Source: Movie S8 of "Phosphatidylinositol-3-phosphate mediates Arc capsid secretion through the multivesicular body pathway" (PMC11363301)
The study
Arc is a neuronal protein that can assemble into virus-like capsids and carry RNA between cells. The authors use biochemistry, genetics and live imaging to ask how Arc is handled inside cells and how it leaves them. Much of the imaging is in HEK293T cells, which make no Arc of their own.

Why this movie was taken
It is one of a set in which Arc is filmed together with a marker of an intracellular compartment. A live HEK293T cell co-expresses sfGFP-Arc (green, Arc protein) and mCherry-TSG101 (magenta; TSG101 is an ESCRT protein, used here as a multivesicular body marker). Overlap of green and magenta looks whitish. Single panel, two-colour HILO (thin inclined light sheet) microscopy. The printed clock runs from 0 to 99 s. A scale bar is drawn but its length is not given for this movie. The caption also mentions JF549 HaloTag ligand, although no HaloTag protein is listed; this may be carried over from other captions.

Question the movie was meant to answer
How do the positions and movements of the Arc and TSG101 signals compare over time?

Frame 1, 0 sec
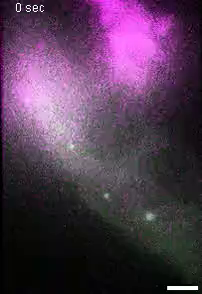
This HEK293T cell makes no Arc of its own, so all the Arc signal comes from the introduced sfGFP-Arc. Arc descends from a retrotransposon Gag and can assemble into capsids, which raises the question of which membrane route carries it out. TSG101 belongs to ESCRT-I, which cycles between cytosol and endosomes. There it gathers ubiquitinated cargo and helps ESCRT-III bud vesicles into the lumen, making a multivesicular body. That body can fuse with a lysosome, degrading its contents, or with the plasma membrane, releasing them as exosomes. The movie tests whether Arc and TSG101 merely sit close together or travel as one object.

At the start, Arc is spread through the cytoplasm and also concentrated in three compact puncta strung along the thinner part of the cell, near its edge. All three carry both signals, so they are candidate Arc-bearing multivesicular bodies, though a diffraction-limited spot cannot show whether Arc is inside, on the membrane or alongside. TSG101 is also abundant in two broad, hazy masses, one with much Arc signal and one with little. These are probably thick cytoplasm, clustered endosomes or overexpressed protein, partly out of focus, so overlap there says little. Shared movement of the puncta would be stronger evidence.

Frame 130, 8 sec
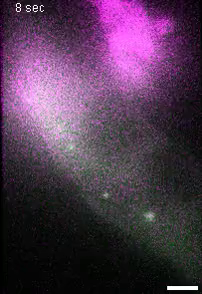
Over these 8 seconds the Arc puncta stay parked: all three keep their spacing along the thin edge of the cell to within a few percent, with no directed run, fusion or loss. A lone capsid, only tens of nanometres across, would be expected to wander quickly if free in the cytosol. Arc here is therefore probably held on something larger or anchored, such as a tethered endosome, or else is a large Arc aggregate. In other cells, most endolysosomes in contact with an ER tether also look static (PMC8316374).

All three puncta keep both signals, consistent with a lasting association, but anchored neighbours would also stay together. The inner punctum, beside the Arc-rich mass, is the most Arc-weighted: TSG101 stands out there only about 0.7 times as strongly as Arc, against roughly equal strength at the other two. Averaged over the interval, a softer fourth concentration of both proteins lies just inside the Arc-rich mass, and a hazy TSG101 patch without matching Arc sits between the middle and outermost puncta, so nearby TSG101 does not guarantee Arc. Two dim, rounded areas with brighter rims are probably nuclei, so the field may hold two cells.

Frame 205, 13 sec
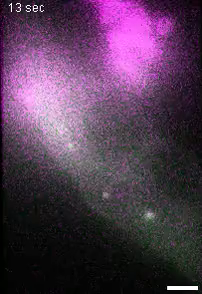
The three Arc puncta remain held in place for another five seconds, and none moves off, splits or vanishes, so the cell shows no sign of breaking down this Arc. Release is harder to exclude. In HeLa cells, multivesicular body fusion gives a sudden burst of a pH-sensitive CD63 reporter, and the signal then lingers for about 107 seconds on average (PMC5839777). sfGFP is less pH-sensitive, so Arc released at the surface might also linger as a spot rather than disperse. sfGFP does dim in strongly acidic compartments, so the steady Arc signal suggests these puncta are not acidifying sharply, although Arc on the cytosolic face would be shielded from that anyway.

The inner punctum, beside the Arc-rich mass, remains Arc-weighted on average but carries a TSG101 signal above the surrounding haze; its brief swings in balance are no larger than noise and show no TSG101 loss. A denser TSG101 patch within that mass varies from moment to moment without a lasting trend. Arc and TSG101 therefore remain associated in position, but without movement their physical coupling is still untested.

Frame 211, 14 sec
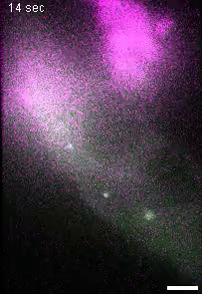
Arc and TSG101 did not visibly rearrange in this roughly one-second step: all three Arc puncta keep their places along the thin edge of the cell. The middle punctum looks fainter, then more Arc-weighted, then compact and mixed again, while the outermost one ends slightly richer in Arc. Such quick swings are within the noise between frames, or could reflect a small vertical wobble of a tethered organelle, so they are not evidence that TSG101 is leaving.

A second is also short for the biology in question. In other cells, ESCRT assembly and vesicle budding at endosomes generally take tens of seconds or longer, so a stable mixed signal here cannot tell whether Arc is being sorted inward or simply rests on the same compartment. The TSG101-rich masses likewise show only fluctuating edges. Arc and TSG101 remain close together, but whether they travel together is still untested.

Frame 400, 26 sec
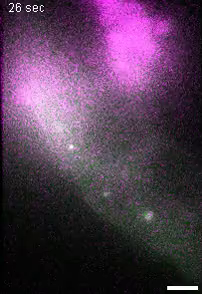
The cell keeps all three Arc puncta tethered for another twelve seconds: none makes a directed run, and the spacing between middle and outermost does not change. The inner punctum wobbles by a fraction of its own width and comes back. Now 26 seconds in, such confinement fits a docked or cytoskeleton-held endosome, or a large Arc assembly, better than a freely diffusing capsid.

The inner punctum keeps a lower TSG101 share than the other two, averaging about 0.7 of its Arc signal, while the outermost stays evenly mixed. Because TSG101 cycles on and off endosomes, its share could vary while Arc stays put, but no such change outlasts the noise here. The middle punctum loses roughly a fifth of its brightness in both Arc and TSG101 without disappearing. Equal dimming of both proteins suits a shared object tilting or sinking out of focus better than selective TSG101 departure. Neither release nor breakdown is shown. The TSG101 masses remain in place, and shared transport is still untested.

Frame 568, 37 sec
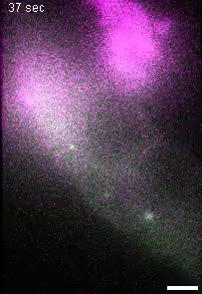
The three Arc puncta stay held along the thin edge of the cell through 37 seconds. Their slight offsets are similar at all three, so the cell or stage probably shifted a little, and no compartment was transported.

The inner punctum stays Arc-weighted on average, with brief mixed moments, while the outermost stays evenly mixed throughout. General mCherry bleaching would affect both, so the difference supports a lower TSG101 share at the inner one, although the TSG101 haze around it makes that share uncertain. The swings themselves are no larger than noise and do not show TSG101 exchanging with the cytosol.

The middle punctum keeps fading, to about half its starting brightness in both Arc and TSG101, and by the end barely stands out from the cytoplasmic Arc. It broadens slightly as it fades, while diffuse Arc holds steady and the inner punctum grows a little brighter. That pattern suits this punctum moving slightly in depth better than bleaching or Arc loss, and no abrupt burst suggests release. The TSG101 masses hold their places, so Arc and TSG101 remain colocalised most convincingly at the outermost punctum, with joint movement still untested.

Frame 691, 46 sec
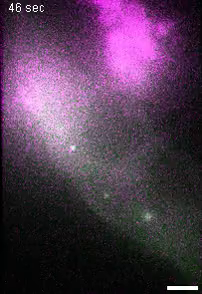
The cell keeps all three Arc puncta confined along its thin edge through 46 seconds, still without transport, fusion or release. In the last few seconds all three shift slightly the same way and their spacing hardly changes, so this is probably a small movement of the whole cell or stage rather than of single compartments.

The inner punctum flickers between Arc-weighted and mixed, but averaged over several seconds it stays Arc-weighted, with TSG101 at about 0.8 of its Arc signal, while the outermost stays evenly mixed. The quick reversals are mostly noise; the lower TSG101 share at the inner punctum is steadier and survives averaging. The middle punctum recovers slightly in both signals and is distinct again, which argues against progressive Arc loss.

The TSG101 masses keep their shape. Arc and TSG101 therefore show continued proximity on nearly immobile structures, but not yet that they travel as one object.

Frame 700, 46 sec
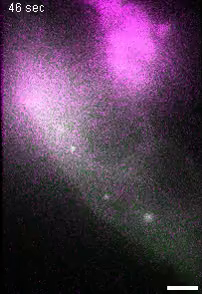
Arc and TSG101 do not visibly rearrange within this interval of less than a second. All three Arc puncta stay in place along the thin edge of the cell, and the TSG101 masses change only in grain.

The interval gives a measure of noise: the inner punctum is compact and bright, then dimmer at the end, while the middle one sharpens slightly. Neither change would be expected from ESCRT sorting or Arc turnover this fast, so photon noise or slight focus wobble is the likelier cause. This strengthens the view that the earlier swings between mixed and Arc-weighted signal were mostly not TSG101 exchange.

Confinement at this short timescale also fits Arc held on a large or tethered structure, while the surrounding haze is probably smaller, mobile Arc species that blur out. Both signals persist at the outermost punctum, but shared transport remains untested.

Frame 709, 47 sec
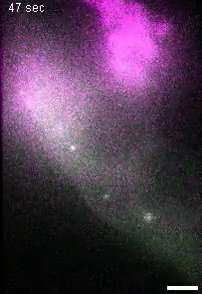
Arc and TSG101 stay in the same arrangement over about one second: all three Arc puncta remain held along the thin edge of the cell, with no transport, fusion or release, and the TSG101 masses keep their places.

The inner punctum regains a compact, bright, mixed signal after its dim moment at 46 seconds. This recovery without displacement argues that the dimming was not Arc loss or TSG101 departure. Arc and TSG101 signals seem to strengthen together there, as they would if one tethered organelle carrying both wobbled back into focus. However, the grain across the whole field also softens, so image noise or compression could account for it, and TSG101 haze still contributes to the mixture.

The middle punctum stays faint and looks slightly Arc-weighted, while the outermost remains mixed. Neither difference exceeds the earlier flicker, so Arc and TSG101 still show stable proximity, not shared travel.

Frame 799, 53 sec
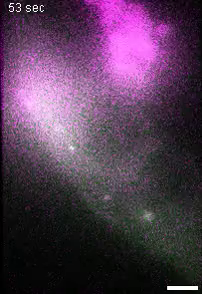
Over these six seconds the cell holds all three Arc puncta along its thin edge, with no run, fusion or release, but their spacing is no longer fixed. The outermost closes its gap to the middle punctum by about 4 per cent, a small fraction of its own width. Arc and TSG101 show the same change, which is weakly consistent with both riding on one structure. The rest of the movement is a back-and-forth shift that all three share, as expected if the whole cell or stage moves a little.

The inner punctum flickers around its usual Arc-weighted balance, a reversible variation rather than TSG101 leaving. The middle punctum ends with Arc and TSG101 about equal. With less TSG101 haze around it, this suggests that some TSG101 really is at that site, but the difference from its usual balance is within noise and cannot show ESCRT recruitment. The outermost punctum stays mixed.

The TSG101 masses keep their outlines. Persistent overlap fits Arc on an endosome, but cannot place it in the lumen.

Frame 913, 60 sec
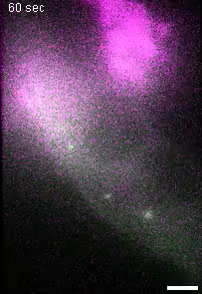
The cell has now kept all three Arc puncta confined along its thin edge for a full minute, with no directed run, fusion or release. All three shift together until about 59 seconds and then partly return, so the cell or stage probably moved and came back. Arc and TSG101 moving together this way does not test coupling, because drift carries everything along.

The inner punctum dims in both signals at about 59 to 60 seconds and looks more Arc-weighted than usual. This coincides with the whole-field movement, so a slight focus change is likelier than TSG101 loss. The middle punctum brightens a little in both signals, and its brief leans toward one protein average out, which favours both proteins being near that site. The outermost stays mixed, with no sign of Arc dispersal.

The TSG101 masses persist. A minute of confinement suits a tethered endosome, but a large, anchored Arc assembly beside one remains possible.

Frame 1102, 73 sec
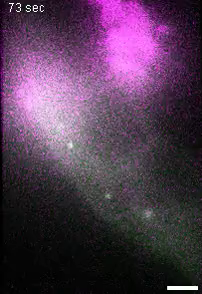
The cell keeps all three Arc puncta tethered through 73 seconds, with no release or fusion, and the inner one is creeping slowly away from the middle one. All three shift toward the Arc-rich mass as the earlier whole-field movement reverses, but the inner goes farther, so its gap to the middle punctum widens by about 2 per cent. The widening is gradual and the same in both signals, which is weakly consistent with Arc and TSG101 moving together on one structure. Slow cytoskeletal flow or slack in a tether could produce it; a motor-driven run would be much faster.

The inner punctum regained its usual brightness by 63 seconds, so its dip at 60 was not lasting TSG101 loss. The middle punctum brightens by over a third in both Arc and TSG101, close to its starting level, which argues against Arc loss or bleaching during its earlier fade and for movement in depth. The outermost dims and broadens slightly at the same time, so focus is not changing equally everywhere. Beside the Arc-poor mass, a small TSG101 knob with little Arc has been present since the start; its brief sharpening at 73 seconds is within noise.

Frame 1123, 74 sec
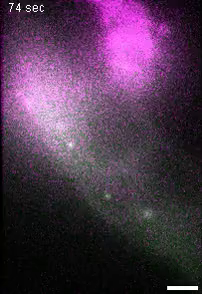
Arc and TSG101 do not visibly rearrange over this second: the cell keeps all three Arc puncta tethered along its thin edge, with no transport, fusion or release.

The inner punctum neither springs back nor breaks into a run; its gap to the middle punctum is still growing by no more than a small fraction of its width. A microtubule motor in a sustained run would usually carry an endosome visibly farther in a second, so a slow shift of a tethered organelle remains the likelier reading. The inner punctum keeps its Arc-weighted balance, and the middle and outermost stay within their earlier flicker.

The small TSG101 knob beside the Arc-poor mass looks hazy again, as expected if its sharper look at 73 seconds was noise rather than TSG101 gathering there. The paired creep fits Arc and TSG101 on one structure, but coupled travel over a real distance remains unproven.

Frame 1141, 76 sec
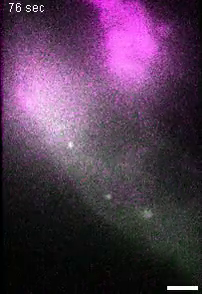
Arc and TSG101 do not visibly rearrange over these roughly two seconds: the cell keeps all three Arc puncta tethered along its thin edge, with no transport, fusion or release. The inner punctum has moved no more than a tenth of its width farther from the middle one, continuing the slow creep of the last quarter-minute. It therefore looks like a tethered structure being drawn along slowly rather than the start of a motor-driven run.

The inner punctum dims and briefly leans toward Arc around 75 seconds, then ends bright and closer to mixed. The middle one, Arc-weighted at 74 seconds, also ends closer to mixed. The grain softens across the whole field at the end, which can blend the two signals by itself, so neither change shows TSG101 recruitment or departure.

The denser TSG101 patch in the Arc-rich mass only fluctuates. Proximity persists, and coupled travel is supported only by these very small shared shifts.

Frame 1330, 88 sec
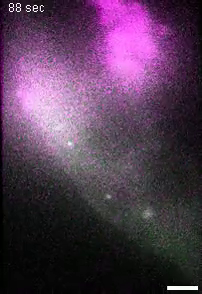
The cell still holds all three Arc puncta along its thin edge through 88 seconds, with no run, fusion or release. The inner punctum creeps a little farther toward the Arc-rich mass, so its gap to the middle punctum is now about 6 per cent wider than at 60 seconds. The middle punctum makes a short excursion of its own, moving away from the outermost by less than half its width around 84 seconds and returning by 88. Arc and TSG101 shift together in both movements, as expected for one tethered organelle, though signal leaking between channels would look similar.

The inner punctum stays Arc-weighted on average, and brief leans at the other two do not outlast the noise, so no TSG101 loading or leaving is shown.

Within the Arc-rich mass, TSG101 stays densest at the end away from the puncta, while Arc is relatively richer toward them. Bulk Arc therefore does not simply follow TSG101 abundance, and any association is probably restricted to certain structures. However, cell thickness and out-of-focus light also shape this haze.

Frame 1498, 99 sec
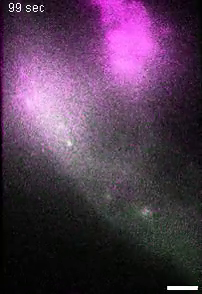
The cell ends the movie with all three Arc puncta still tethered along its thin edge, and no run, fusion or evident release has been seen in 99 seconds. The outermost punctum moves closer to the middle one; their gap is now about 15 per cent smaller than at the start, a change of nearly the outermost punctum's own width. Its Arc and TSG101 signals moved together, consistent with one slowly drawn, tethered organelle, while the cell edge beside it shows no matching movement.

The inner punctum stays bright and Arc-weighted, as it has been on average throughout. The middle one fades again by about a third in both signals and is barely distinct. It has recovered from such a dip before, so movement in depth is likelier than Arc loss. TSG101 remains dense in its masses, but the small knob beside the Arc-poor one has dimmed by about a quarter since the start and its link to the mass has thinned. That cell part may be drawing back or leaving focus.

Overall, a subset of Arc stays near TSG101 on slowly creeping structures, probably endosomes, while much of each protein lies elsewhere. The movie supports lasting proximity and small shared shifts, but cannot establish transport over distance, Arc's entry into multivesicular bodies or its release.

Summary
Arc descends from a retrotransposon Gag and can form capsids. TSG101 belongs to ESCRT-I, which is recruited to endosomes and helps bud cargo into multivesicular bodies, bound for lysosomes or release. In this HEK293T cell, introduced sfGFP-Arc is spread through the cytoplasm and concentrated in three puncta along the thin edge, where TSG101 signal is also present throughout. All three stay confined for 99 seconds, with no long run, fusion or evident release. Such confinement suits Arc on tethered endosomes or in large assemblies better than freely diffusing capsids; in a companion film without the TSG101 marker (Movie S1), most Arc clusters also stay near their places for about 1,000 seconds. Within this confinement the inner and outermost puncta creep slowly, each by roughly its own width or less. The outermost is evenly mixed and the inner is Arc-weighted throughout; faster changes in balance are mostly noise. The middle punctum fades to about half, recovers by 72 seconds and fades again, in both signals together. Broad TSG101 masses persist, one rich in Arc and one poor.

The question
The movie answers this partly. Arc and TSG101 share positions at a few puncta, most convincingly the outermost and middle ones, where both stand out about equally. At the inner punctum TSG101 stands out only about three-quarters as strongly as Arc, no higher than the ratio in diffuse cytoplasm at the tapering end of the cell, so specific TSG101 enrichment is doubtful there. Elsewhere the proteins differ: one TSG101 mass has little Arc, a hazy TSG101 patch between the middle and outermost puncta has no matching Arc, and the tapering end carries relatively more Arc. Their movements agree as far as they can be tested. The gap between middle and outermost shrinks by about 15 per cent and that between inner and middle grows by about 8 per cent after 57 seconds, almost equally in both signals. Slow brightness changes at the outermost and middle puncta are also closely matched, more than in nearby cytoplasm. This suggests one structure carrying both proteins, but the distances are small, and channel bleed-through and colour compression could mimic part of the agreement. Overlap at this resolution cannot place Arc inside multivesicular bodies. Release cannot be fully excluded either, because fused multivesicular bodies can leave lingering spots (PMC5839777).

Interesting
First, the inner and outermost puncta shift by similar amounts toward the Arc-rich mass between 47 and 99 seconds, while the middle one does not follow. Their own separation hardly changes. They could share slow cytoskeletal flow, with the middle one tethered separately. The shifts are clear of localisation error and the nearby cell edge does not match them, but the cause is a guess. Tracking each channel with fixed beads, with and without actin or microtubule drugs, would test this.

Second, the TSG101-rich mass with little Arc, and the small TSG101 patch between puncta, show that abundant TSG101 alone does not concentrate Arc. The mass could be overexpressed TSG101, or a neighbouring cell expressing little Arc: two dim, rimmed areas that are probably nuclei suggest that more than one cell may be in view. A knob of TSG101 beside this mass dims by about a quarter and its link to the mass thins, possibly as part of that cell draws back or leaves focus. A membrane marker and endogenously tagged TSG101 would help.

Third, the middle punctum broadens slightly while it fades and later recovers, whereas the outermost is dimmest when the middle is brightest. Each tethered structure probably wobbles separately in depth, which is likelier than bleaching, Arc loss or acid quenching of sfGFP, since TSG101 fades equally. Three-dimensional imaging would test this.

